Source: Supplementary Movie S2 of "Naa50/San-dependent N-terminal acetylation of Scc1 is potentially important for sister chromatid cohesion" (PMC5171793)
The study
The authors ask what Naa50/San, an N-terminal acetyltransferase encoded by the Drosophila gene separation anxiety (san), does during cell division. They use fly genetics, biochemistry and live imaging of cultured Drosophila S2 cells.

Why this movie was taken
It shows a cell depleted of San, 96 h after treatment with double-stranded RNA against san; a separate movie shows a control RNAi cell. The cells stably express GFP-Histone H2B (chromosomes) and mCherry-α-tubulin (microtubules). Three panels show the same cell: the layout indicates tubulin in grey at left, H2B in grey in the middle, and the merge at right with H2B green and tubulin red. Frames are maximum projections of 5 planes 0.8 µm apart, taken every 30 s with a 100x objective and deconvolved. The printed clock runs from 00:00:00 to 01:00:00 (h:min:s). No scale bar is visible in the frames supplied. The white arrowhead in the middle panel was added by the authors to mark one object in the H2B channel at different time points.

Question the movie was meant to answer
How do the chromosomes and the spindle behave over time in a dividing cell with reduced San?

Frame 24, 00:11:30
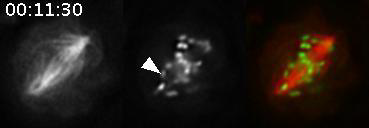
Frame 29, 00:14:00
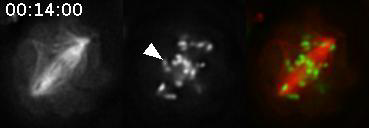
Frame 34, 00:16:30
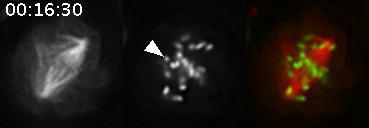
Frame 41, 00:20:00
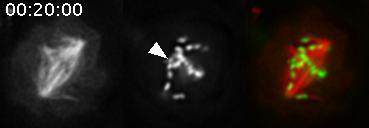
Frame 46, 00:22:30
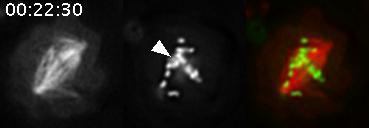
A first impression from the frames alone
A transient off-axis microtubule focus forms on the flank where the arrowed chromatin body stalls, then folds back into the spindle. Seen: from about 12:00 bundles bow out on this flank. By 16:30-20:30 they give the spindle a triangular outline with a distinct vertex, and the flank is reabsorbed by about 24:00-25:30. The arrowed body lies on or next to the bowed bundle during its slow phase (about 14:00-20:00), and near the vertex at 20:00. Known: in Drosophila cells, kinetochore fibres can grow from chromatin and their free minus ends can be gathered by Ncd and dynein; S2 cells can also carry extra centrosomes that cluster. Inference: a poorly restrained chromatid may keep its own fibre, whose loose minus end makes a temporary mini-pole. Capture of that fibre by the opposite pole could then be the step that changes the chromatid's polarity. That would be pole switching by moving the fibre rather than by releasing and remaking the kinetochore attachment. The notes treat the focus and the body separately.

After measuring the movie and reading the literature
Side fibres briefly form a third spindle corner
In one cohesion-defective fly cell, microtubule fibres at the side of the spindle briefly meet at a third corner and then fold back in, much as loose chromosome fibres are known to do; nothing tested shows that this makes the marked chromatid change poles.

The observation stands, as one event in one cell. A microtubule bundle from the lower pole bows out on the upper-left flank from about 12 minutes, meets fibres from the upper pole at a distinct corner by about 16 minutes, and folds inward between 19:30 and 23:30. Flank extension peaks at 37 px, against 20 +/- 3 px (maximum 26) outside the event, on a spindle 65-75 px long. Frames are unrepeated.

What is not tested comes first for the cause: fibre polarity, a centrosome at the corner, kinetochores and depth cannot be read from this projected movie.

The link to the arrowed chromatid is weaker than stated. In 11 of 15 usable frames the body is 0.19-0.30 of a spindle length from the corner, along the lower-pole side of the bundle. At least two other chromatin bodies share the flank. The opposite flank shows three smaller off-axis episodes, two with a corner, at about 7-8, 18-32 and 47-53 minutes. Some ends lie 13-18 px from bright chromatin, though dim out-of-focus chromatin is present there.

A pole switch by fibre capture is not shown. In its favour, the body moved inward with the flank and was slightly faster during the fold (0.019 spindle lengths per minute) than just before (0.011) or after (0.008). Against it, the body moved fastest at 9-13 minutes (0.056), before the corner was distinct, and moved on to the upper pole only from 32 minutes, about 8-10 minutes after the fold.

Of three other san-RNAi movies, one (S3) shows a focus folding in, but as a larger third pole carrying chromosomes. S6 shows side bundles ending at kinetochore markers and S4 loose side bundles, without a fold. Control S1 shows none in sampled frames but segregates by 18 minutes, so does not control for delay. S8 is uninformative.

The best explanation is ordinary (inference, about 0.55): chromatid-associated fibres reach the periphery and microtubules from the other pole gather their free ends. The nearest paper opened, a review, describes this in S2 cells. Cohesion loss followed by extra poles is reported in human cells. Crossing astral bundles or an extra centrosome remain possible.

The source paper attributes the chromatid's oscillation to Aurora B-dependent detachment; the passages read do not mention the flank focus, and Fig. 2B omits its clearest minutes. I call it a new instance of a known kind.

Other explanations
1. Long astral or interpolar microtubules from the two poles crossing or zippering at the side (about 0.22). For: both poles have lateral bundles before the corner forms, and the other flank has bundles whose ends lie far from bright chromatin. Against: fibres also run from the corner to the chromatin mass and the corner brightens as it folds; the brightening could also come from overlap.
2. An extra or split centrosome or acentriolar pole that clusters (about 0.16). For: S3 has a third pole that merges. Against: thin fibres with no bright early focus; it builds up in place. No centrosome marker, so not excluded.
3. Projection or deconvolution artefact as source of the corner (about 0.05). Against: coherent motion over about 20 frames. Body-bundle contact in depth remains unproven.

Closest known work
Nearest opened: PMC9323100 (passages), which describes Maiato et al. 2004 (original not opened): in live S2 cells, k-fibres form from the unattached kinetochore of mono-oriented chromosomes, extend to the periphery, meet astral microtubules and become oriented to poles. Same: cell type, fibre geometry, reorientation. Left as new: only that it is seen once in a San-depleted cell with separated chromatids; kinetochore origin is unproven.
PMC3149067 (opened, passages): in human cells uncoordinated cohesion loss is followed by extra spindle poles. Differs: poles arise 60-344 min after scattering with disengaged centrioles, not transient flank foci.
PMC2719800 (search abstract only): multipolar pole coalescence and kinetochore mis-attachment in cancer cells; true poles, human cells.
PMC5706958, PMC6635507 (search abstracts only): NuMA/dynein at minus ends and k-fibre re-anchoring; mammalian, experimentally induced or manipulated.
PMC6003134 (opened for keywords): S2 ultrastructure; returned passages did not bear on this.

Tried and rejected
Automatic corner and pole detection by principal axis jumped between structures and was rejected, replaced by fixed-direction pole finding and flank profiles plus hand-read corners. Body matching failed in 4 of 15 frames (36, 42, 43, 46), excluded. S8 as a second cohesion-defective condition shows metaphase to anaphase and interphase. Frame duplication and bleaching checked, not found. Whether flank foci occur near lone chromatids more often than chance was not tested: too few events and no matched control.

